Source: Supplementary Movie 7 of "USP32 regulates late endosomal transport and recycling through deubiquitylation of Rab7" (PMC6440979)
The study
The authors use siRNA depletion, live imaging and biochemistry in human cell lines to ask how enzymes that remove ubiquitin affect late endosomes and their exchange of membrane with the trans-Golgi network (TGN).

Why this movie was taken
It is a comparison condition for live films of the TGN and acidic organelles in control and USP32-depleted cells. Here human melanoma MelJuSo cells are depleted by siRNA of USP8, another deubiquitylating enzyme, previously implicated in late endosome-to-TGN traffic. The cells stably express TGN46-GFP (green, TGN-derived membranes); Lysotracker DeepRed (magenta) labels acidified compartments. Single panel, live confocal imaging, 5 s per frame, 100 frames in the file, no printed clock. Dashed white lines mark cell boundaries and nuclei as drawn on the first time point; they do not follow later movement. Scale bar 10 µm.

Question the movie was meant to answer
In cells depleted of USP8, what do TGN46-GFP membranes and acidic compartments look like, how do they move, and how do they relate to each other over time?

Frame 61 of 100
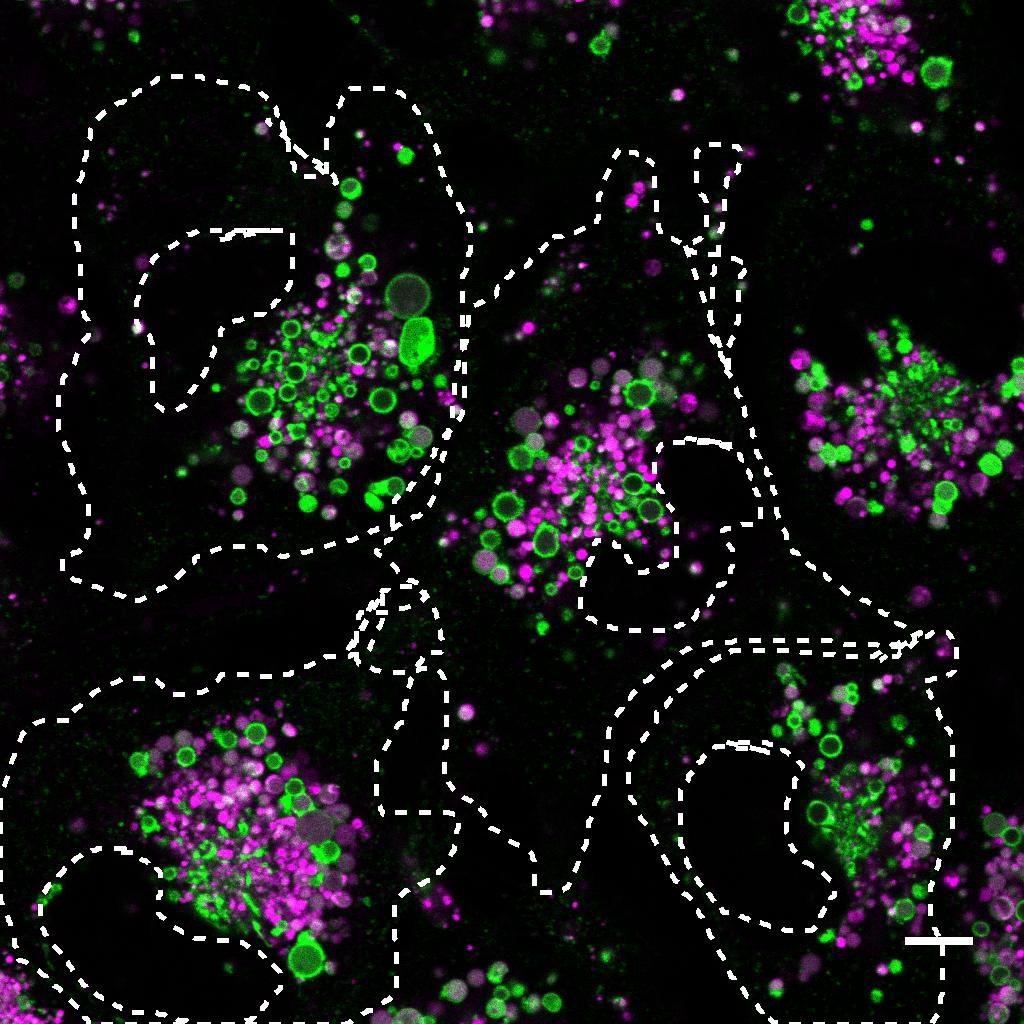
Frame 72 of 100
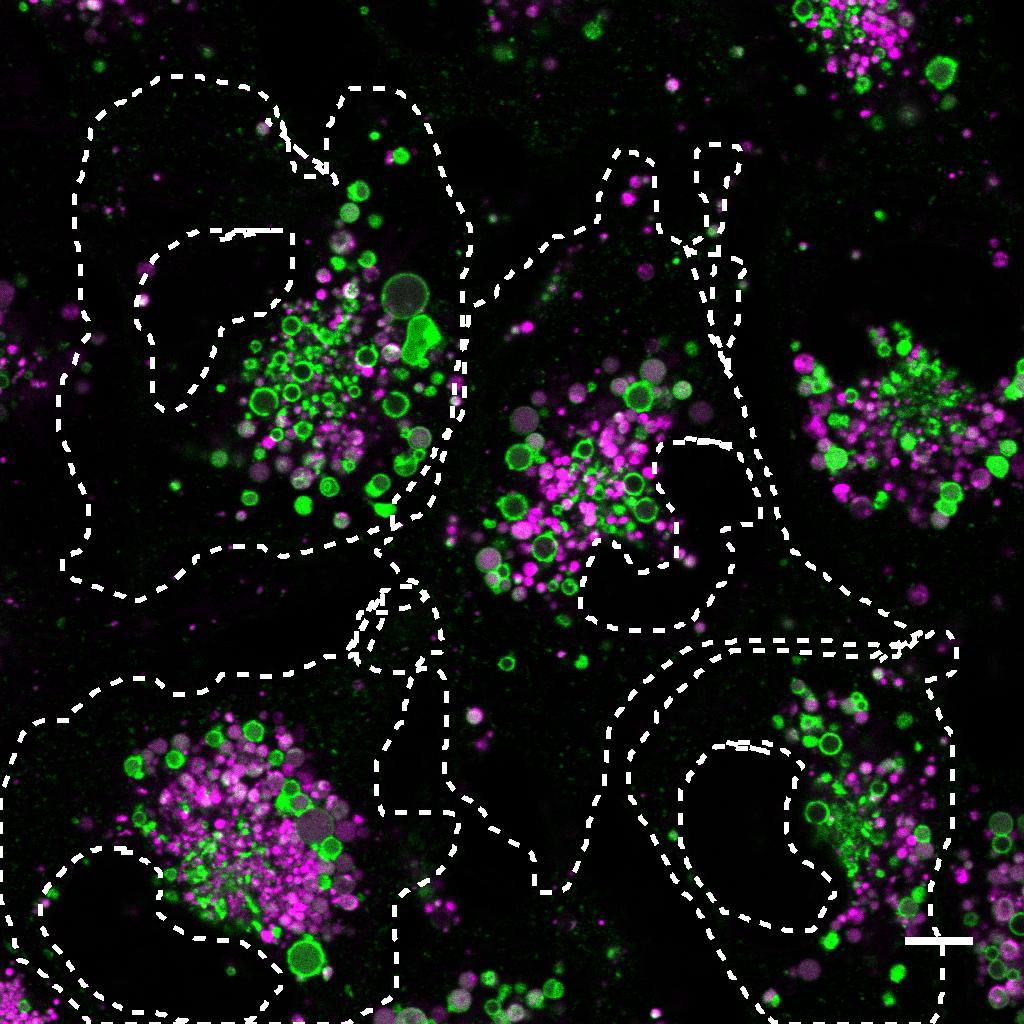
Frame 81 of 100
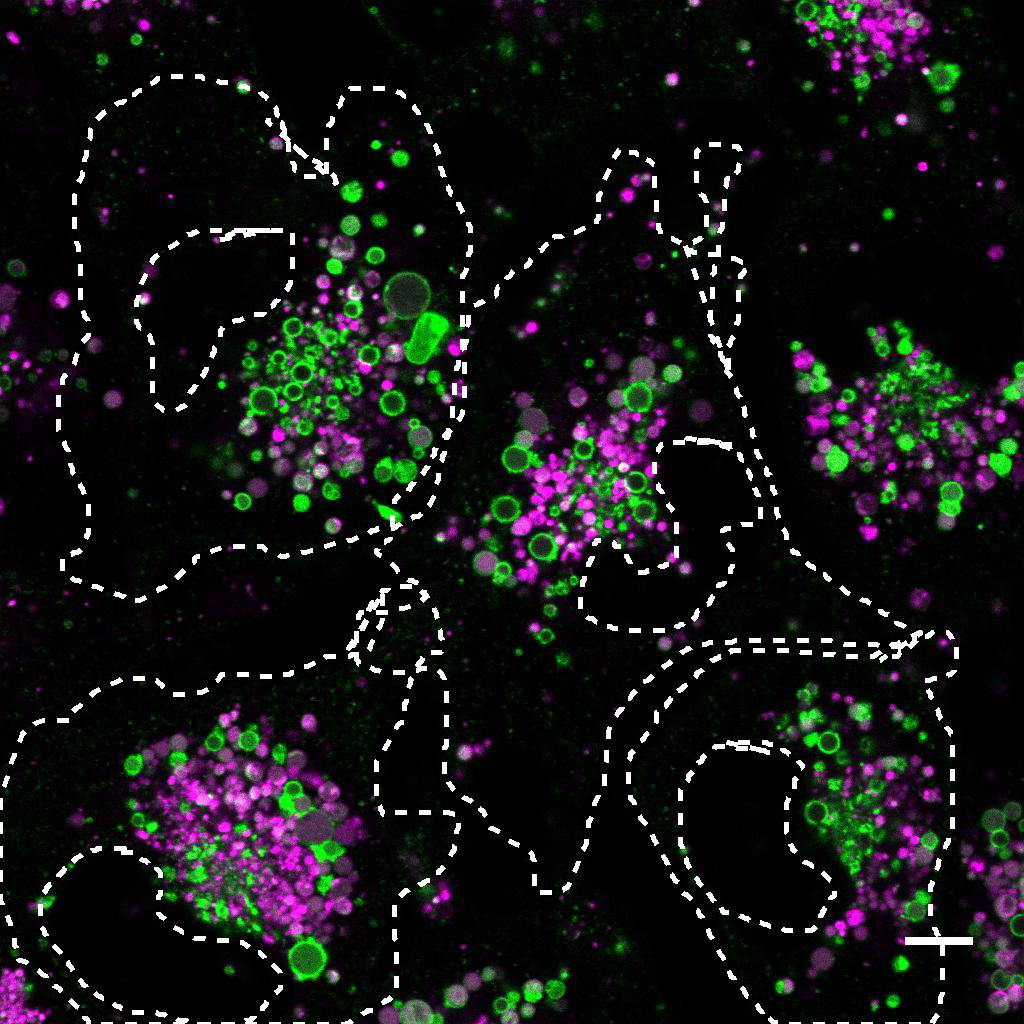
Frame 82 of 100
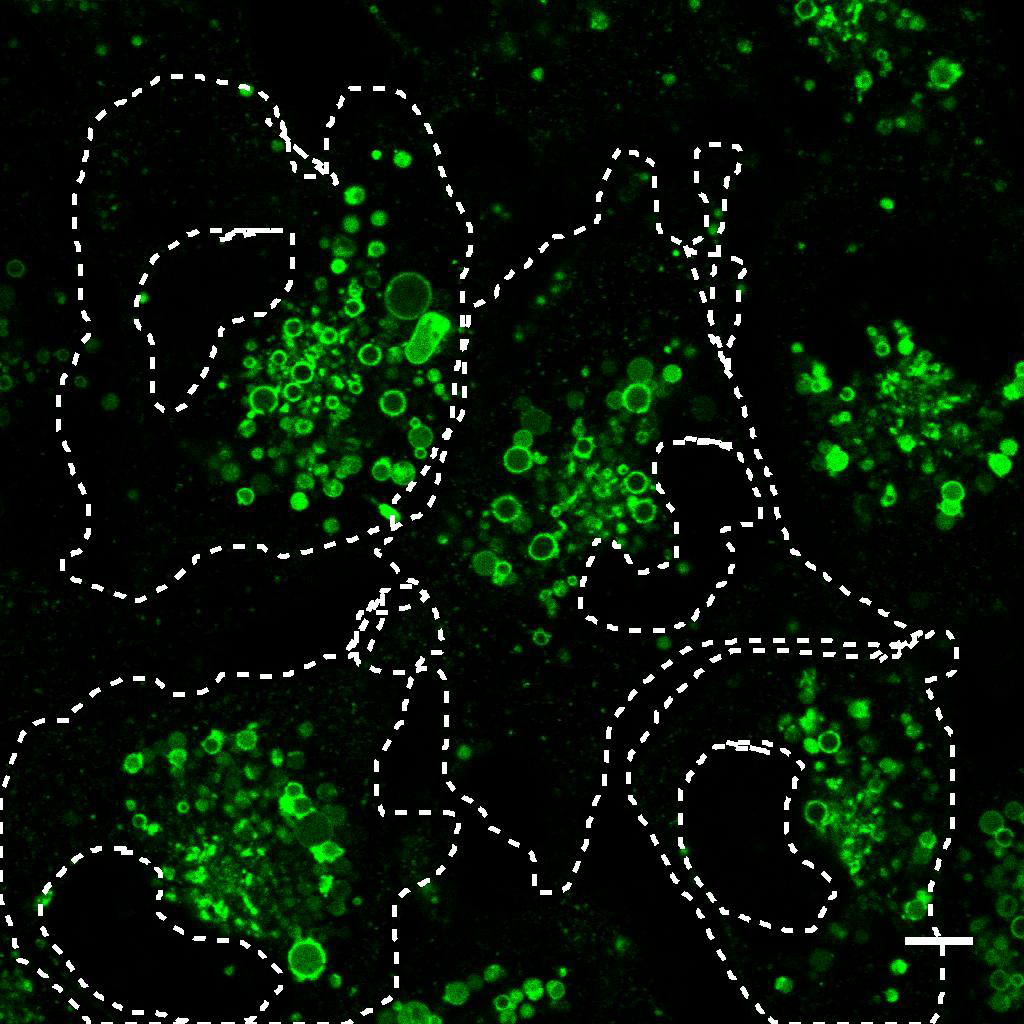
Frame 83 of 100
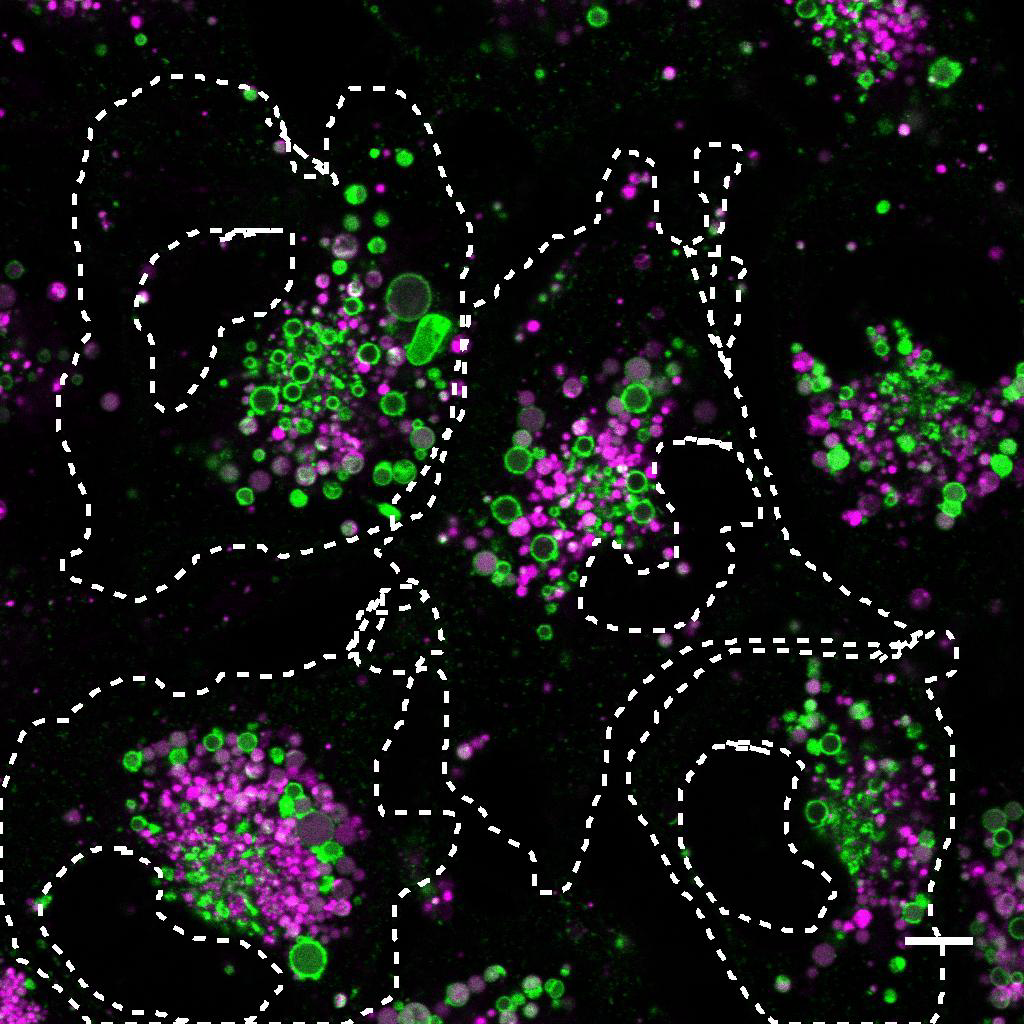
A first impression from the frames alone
The two ringed mergers pose a membrane-volume problem: section area seems conserved while the product becomes round. In both ringed mergers the wall is lost within one 5 s step. The product rounds up with a lumen section close to the sum of the two earlier ones. If all are spheres cut at the equator, summed section means summed membrane, but for equal spheres the volume would have to rise by about 40% (a factor of root 2). If volume is conserved instead, the section should fall by about 20% and surplus membrane must go somewhere, for example into tubules, folds or internal membrane. Flattened organelles would remove the conflict. No tubule leaves the product visibly. This tests whether fusion alone, or fusion plus water influx, enlarges vacuoles after USP8 loss. The measurements here may be too coarse to decide.

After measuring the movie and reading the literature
Two vacuole mergers roughly conserve estimated volume
In two of two measurable vacuole mergers in USP8-depleted cells, the rounded product was 15-20% smaller in cross-section than its two parents together, which is what pooling their contents would give, so a large intake of water is not needed to explain it.

The decisive test, true volume and membrane area from z-stacks, cannot be made on this single-plane film, and no merger in control cells was measured. What follows rests on two events.

Cells lacking USP8 fill with large vacuoles ringed by TGN46-GFP. The first reader saw two pairs of rings merge and argued that the product's section equalled the parents' sum while it became round, raising a choice between water influx and surplus membrane. The mergers are real in 2 of 2 cases: the shared wall vanishes within one 5 s step and an elongated outline remains. A search over touching pairs found no other convincing ringed merger here, and none in a USP32-depleted TGN46 film or a Rab7 film. It was not run on the control film, so nothing here ties merging to USP8 loss.

Tracing the wall, the section just after fusion is nearly the sum (0.98 and 0.95), but the product is then elongated. Once round, it is 0.79 and 0.85 of the sum, where pooled constant volume predicts 0.80 and 0.81. Section conservation after rounding therefore holds in 0 of 2 events.

Some measurements point the other way. Judged by the dark lumen, the late ratios are 0.88 and 0.98, which at face value mean volume gains of 15% and 34%. Simulated shells suggest this is blur, which eats proportionally more of small lumens, but the blur was assumed, and event 1 falls slightly below the simulated range. Unfused neighbours vary by about 15% with focus, and the neighbour of event 1 shrinks during frames 72-80. Event 1 had, however, already shrunk by frames 65-69, when that neighbour was near its largest; in event 2 the neighbour grew slightly. A 40% influx is very unlikely; 5-15% cannot be excluded.

Constant volume implies about 20% surplus membrane. In 1 of 2 events the wall dents inward at frame 63 and a bright cap follows at 64-67. This corrects the impression that nothing but rounding is seen, but it is not proof: an acidic organelle lies at the dent and the smaller parent already carried a bright patch. Median wall brightness did not rise.

The source passages, Fig. 3 and the supplement text searched describe no mergers; the supplementary panels were not viewed. The nearest opened paper, PMC11584181, reports enlarged early endosomes at unchanged total volume after USP8 loss and infers more fusion. What is added is a rough volume estimate for two single mergers, an ordinary result.

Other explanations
1) Membrane area conserved, volume up ~40% by water influx. For: lumen-edge ratios near 1. Against: wall-ridge ratios 0.79 and 0.85 against at least 1.01 simulated (0 of 2 fit). Probability about 0.04.
2) Partial influx, volume up 5-15%. For: event 2 ratio 1.08, lumen-edge values. Against: event 1 ratio 0.995; blur alone can give 0.87. Not excluded. Probability about 0.13.
3) Flattened or off-equator organelles, with the section change partly a focus effect. For: no z data; neighbours vary by about 15%. Against: the section fell in 2 of 2 events, before the neighbour's fall in event 1 and against a slight neighbour rise in event 2. Probability about 0.12.
4) One ring slides out of plane. Against: one outline enclosing both former lumens appears in a single step and relaxes. Probability about 0.01.

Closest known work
PMC11584181 (opened at passages) is nearest: loss of USP-50/USP8 enlarges early endosomes in worms while their total volume stays similar, from which the authors infer more homotypic fusion; USP8 knockout also enlarges them in human cells. Same: enlargement by fusion, no net gain in volume. Differs: population data on PI3P-labelled endosomes, with no single merger followed in the passages read. Left as new: the section change in two single mergers of TGN46-GFP vacuoles.
Seen as abstracts only: PMC8610251, lysosomes fewer and larger under PIKfyve inhibition, consistent with coalescence; PMC9203271, macropinosome shrinkage by ion exit relieving osmotic pressure and easing budding; PMC6299085, intralumenal fragment pathway in yeast.
Memory lead, not retrieved: Skjeldal and colleagues on tubules after early-endosome fusion.

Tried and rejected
Inner-edge lumen areas as the decisive measure: simulation shows they overstate the product/sum ratio, though the blur was assumed. Wall brightness as a membrane budget: inconclusive in one plane with fading or focus change. Possible third merger near (284-300,429), frames 88-91: too defocused. The 5 other flags in the main film and 11 in the siUSP32 film: rejected by eye from small crops. First full-film search returned nothing and was replaced. Frames 82, 86, 89-91 and 93 lack the magenta channel, so the acidic contents cannot be followed across event 2; areas were measured in green.

